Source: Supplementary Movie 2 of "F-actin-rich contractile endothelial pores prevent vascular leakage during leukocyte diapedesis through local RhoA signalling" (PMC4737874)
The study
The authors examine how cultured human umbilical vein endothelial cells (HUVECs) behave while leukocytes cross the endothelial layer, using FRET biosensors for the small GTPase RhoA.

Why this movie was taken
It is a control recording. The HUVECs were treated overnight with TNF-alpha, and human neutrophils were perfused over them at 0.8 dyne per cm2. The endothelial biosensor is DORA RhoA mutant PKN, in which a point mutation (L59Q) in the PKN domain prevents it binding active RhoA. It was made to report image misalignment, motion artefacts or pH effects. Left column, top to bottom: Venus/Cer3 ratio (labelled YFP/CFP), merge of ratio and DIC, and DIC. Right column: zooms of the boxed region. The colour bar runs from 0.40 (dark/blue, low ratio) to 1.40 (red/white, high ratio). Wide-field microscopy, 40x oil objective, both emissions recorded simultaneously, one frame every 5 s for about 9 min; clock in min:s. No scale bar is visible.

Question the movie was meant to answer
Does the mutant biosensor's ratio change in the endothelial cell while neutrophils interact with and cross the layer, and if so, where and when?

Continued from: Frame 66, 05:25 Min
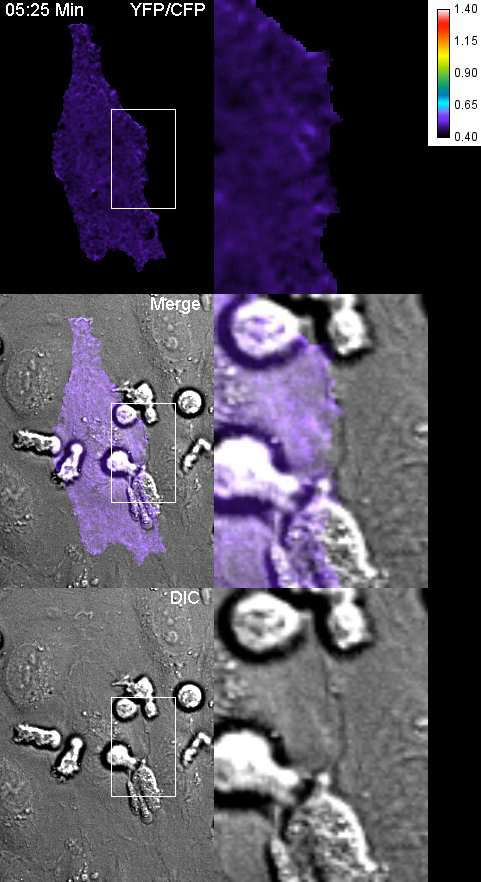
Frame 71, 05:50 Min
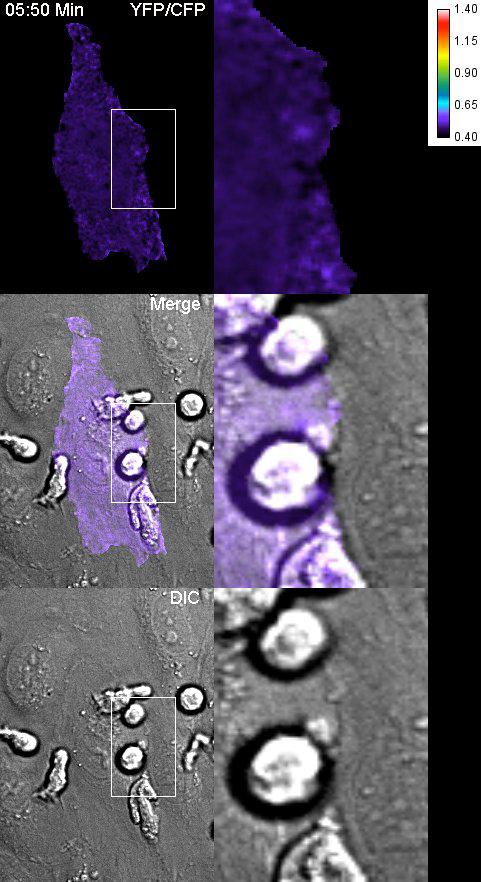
The crossed neutrophil leaves its probable entry site and migrates beneath the HUVEC margin. Its tail stays near the junction until about 05:35, then pulls free; by 05:50 the cell is a narrow, textured wedge further down the margin with its fingers drawn closer together. Probably myosin retracts the uropod while actin extends the front. The HUVEC's label now covers more of it and reaches slightly further out behind it, with no gap, consistent with the margin spreading back over the vacated site.

The round neutrophil loses its taper and moves back toward its anchor by 05:45, so it is probably pulling itself in by contraction, although elastic recoil is possible. A small bright knob appears beside it at 05:50, a new process or attached fragment. It remains thick and apical, as does the ragged upper cell, which shifts onto the HUVEC.

The mutant sensor outlines the crossed cell with thin bright and dark strips, clearest at 05:40, that weaken by 05:50. This favours edge displacement; no lasting rise follows its passage.

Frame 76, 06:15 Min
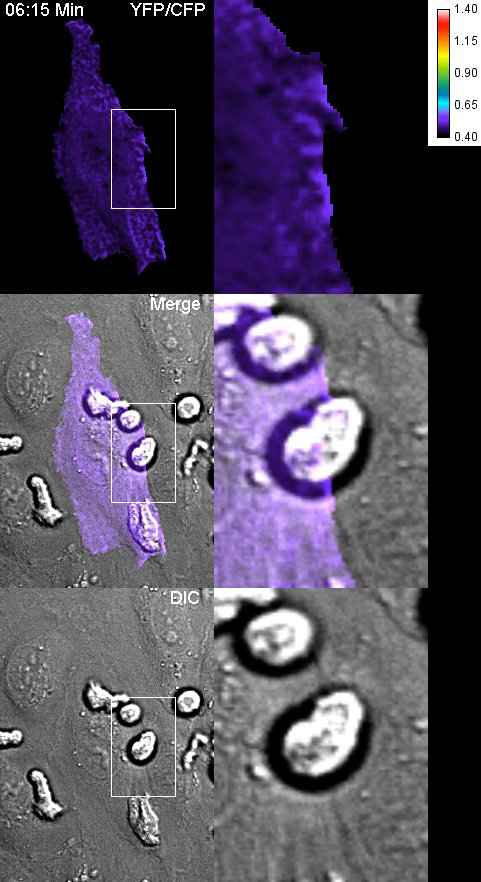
The round neutrophil turns its small knob into an exploratory front over the neighbouring endothelial cell, then gathers itself into it. The knob fans into a thin, lacy patch by 05:55 and a branched process by 06:00, supporting a growing process over the attached fragment I allowed for at 05:50. The body lengthens into this process by 06:05, and by 06:15 the branches are gone, leaving a smooth oval astride the junction. Probably actin extended the front and myosin drew the body forward. A bright speck behind it may be shed or tethered membrane. The cell stays thick, hence apical: crawling or probing, not crossing.

The crossed neutrophil continues down the HUVEC margin, leaving continuous label and faint ridges behind it, perhaps membrane folds or stress fibres. The neutrophil at the opposite margin moves off this HUVEC.

The HUVEC's small marginal lobe narrows to a point, probably a ruffle. The mutant sensor brightens in a thin strip there from 06:05 to 06:15, still low on the scale; its restriction to the edge favours displacement.

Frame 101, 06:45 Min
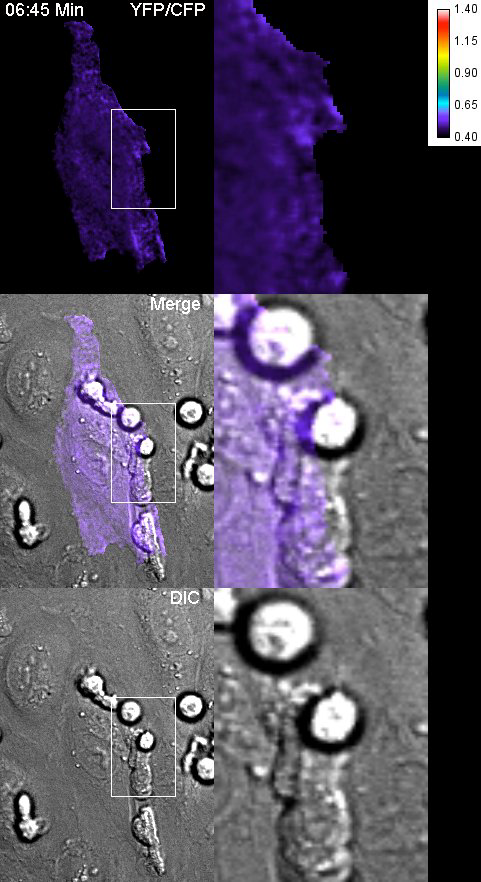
A second diapedesis is probably under way near the first crossing site. The neutrophil that was a smooth oval astride the junction is round by 06:20; at 06:30 a faint, thin lobe first appears below it along the junction, grainy and sharply edged by 06:35. By 06:45 the lobe is longer, while the bright apical body has shrunk by about two fifths since 06:25. This transfer suggests that an actin-driven front has passed beneath the endothelium and that myosin is squeezing the rest through. A narrower textured strip beside the lobe may be another protrusion or a HUVEC fold.

The HUVEC's label overlies part of the lobe, whose outer side probably lies under the neighbour; no wide gap opens. Bright, ragged material appears beside the body, perhaps membrane of this cell or a HUVEC ruffle. The earlier crossed neutrophil extends a narrow front beyond the HUVEC's lower tip, probably migrating beneath the neighbour.

The mutant sensor flickers. At 06:35 the whole near margin brightens while the opposite one dips, as displacement would do, and a strip brightens over the earlier crossed cell at 06:35 and 06:45 but not at 06:40. Around the entering cell the ratio rises by only about 4% at 06:45, mostly beside its body and on the small marginal lobe, so displacement or thinning of the overlying HUVEC is likelier than RhoA activity.

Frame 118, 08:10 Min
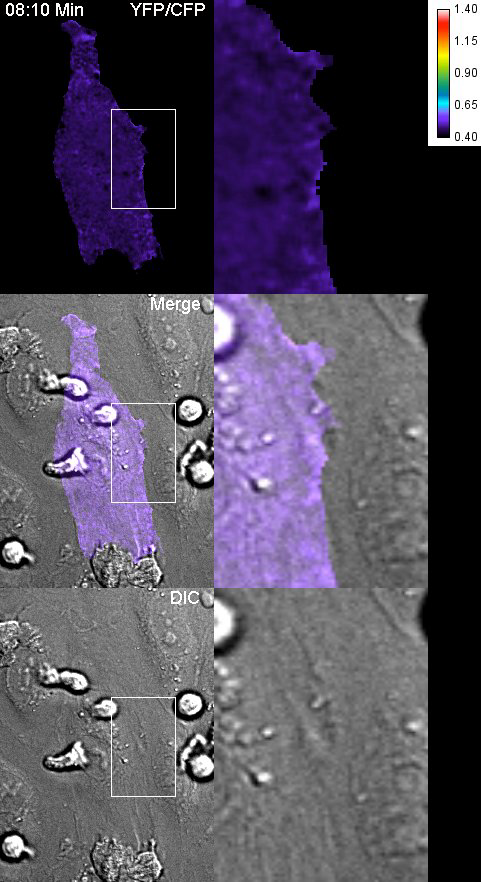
The second neutrophil completes its probable diapedesis and follows the first beneath the HUVEC margin. By 06:55 its round apical body is reduced to a small bright knob, about 25 s after its front first showed, and by 07:00 it is a thin, grainy strip with a small tail, probably the uropod, at the junction. The tail frees by 07:15, and by 08:10 two broad, granular neutrophils lie at and beyond the HUVEC's lower end, probably beneath neighbours. Their shared route may reflect a permissive junction or less resistance along this margin.

The HUVEC's label stays continuous over the vacated path. Its edge, indented as the cell passes at 06:50, is back out by about 07:10, so the junction probably resealed promptly. Another neutrophil lands on the HUVEC beside the passing cell at 06:55 and leaves by 07:25, when a similar cell appears downstream at the opposite margin. If it is the same one, flow carried it there. That cell then crawls back upstream onto the HUVEC by 08:10; crawling against flow is known in this setting (PMC10503216). A flat granular cell beyond the opposite margin may have crossed elsewhere.

The mutant sensor shows weak bright strips that follow the passing cell down the margin until about 07:55, then fade to a nearly uniform low ratio. This supports displacement or thinning of the overlying HUVEC, with no sustained false signal after two probable crossings.

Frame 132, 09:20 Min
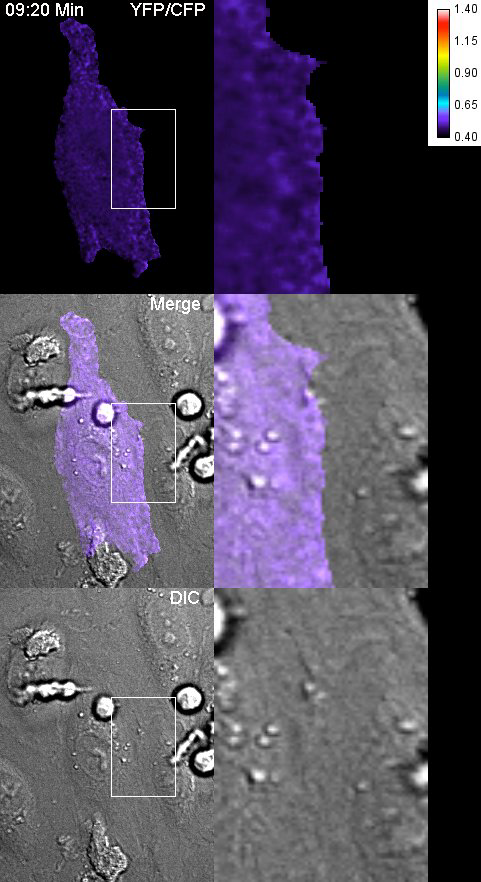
The endothelium ends this interval intact, while the neutrophils that crossed disperse beneath it. Of the two granular cells at the HUVEC's lower end, one slides out of the field by about 08:50. The other narrows into a wedge by 09:20, its tapered rear, perhaps the uropod, still overlapping the HUVEC's label. The HUVEC's lower edge draws out into prongs around a notch, so it probably continues to adjust to them. At the crossing junction, its small lobes resolve into one point above a fairly smooth, gap-free margin, consistent with lasting closure.

No new crossing is visible. The angular apical neutrophil compacts by 08:25 and is gone by 08:35, leaving no flat lobe, so it probably detached. Another backs onto a neighbour and, from about 08:40, trails a thin process toward the HUVEC margin, upstream of its body, so it is probably tethered, though it could be probing. The first neutrophil to arrest at the boxed junction is still round and apical at 09:20, so arrest near a junction does not commit a cell to cross.

The mutant sensor remains low, with only faint mottling and small flickers at the lower edge. Two probable crossings thus gave only small, transient edge changes, making motion or pH unlikely sources of a large, sustained rise under these conditions; RhoA activity itself remains unmeasured here.

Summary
TNF-alpha-inflamed endothelium normally displays selectins and ICAM-1, which capture neutrophils from flow; the neutrophils then crawl to a junction, squeeze through and leave a barrier that must reseal. At 00:00 a confluent HUVEC sheet carried no recognisable neutrophil on the sensor cell. One passed over it from 00:50, apparently tethering in hops, and others arrested and clustered at one junction from 01:20. Until about 04:45 they polarised, probed, rounded up or detached without clear crossing. The junction neutrophil then probably crossed in about 25 s (04:45–05:10), changing from a thick, bright body to a thin, grainy cell with a small tail. A second probably followed near the same site in a similar time (06:30–06:55). Actin-driven fronts and myosin-driven rear retraction probably powered both passages. The crossed cells migrated along and beyond the HUVEC's lower margin, and by 09:20 the crossing margin was smooth, with no visible gap. The mutant sensor, blind to active RhoA, stayed near the bottom of its scale throughout, its mean ratio drifting only from about 0.43 to 0.44.

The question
The movie answers this clearly for sustained changes, but only partly for brief, local ones. The mutant sensor showed no sustained rise during adhesion, crowding, probable crossing or resealing. Around the crossing site it rose by about 4% at 05:05 and at 06:45, and was back within about 15 s each time. In the study's companion recording with the working sensor, the endothelium beside a crossing neutrophil rose by about 6% and stayed raised for about a minute, so persistence separates the two better than peak height. Small spots on the mutant's margin reached nearly 0.6 (04:30–04:35). Many margin rises, including those at 00:35 and 00:45 before any contact, came with a fall at the opposite margin, as a slight sideways image displacement would produce. pH changes are not excluded, and dips below 0.40 cannot be seen on this display. Crossing beneath the HUVEC is inferred from DIC. One labelled cell cannot measure RhoA activity or set a firm detection threshold.

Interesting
First, two neutrophils probably crossed near the same junction within about 2 min and took the same route down the margin. In other work, neutrophils exit beneath Rac1-dependent junctional membrane protrusions, and later cells reuse the same exit (PMC8437435). This HUVEC's ruffling margin, with its small lobe at the site, fits that, but chance or neutrophil clustering could also explain it (moderate to low confidence). The first cell to arrest there never crossed. Labelled VE-cadherin and ICAM-1, with many crossings compared with randomised sites, would test this.

Second, neutrophils repeatedly made and withdrew fronts before crossing (03:10–03:35, 03:45–04:05). The reversals are clear; that they sample junction permissiveness is a guess. Neutrophil F-actin and myosin reporters, with beta2-integrin or chemokine-receptor blockade, could separate active probing from flow drag.

Third, the HUVEC's edge moved in by about a quarter of a neutrophil diameter as each cell passed and returned within about 20–40 s (05:10–05:50, 06:50–07:10), without a visible gap. Ruffling or passive recoil could do this (moderate confidence for closure, low for mechanism). Confocal imaging of membrane and F-actin, with a flow tracer for leakage and Rac1 or RhoA/ROCK inhibition in the endothelium, would distinguish them.

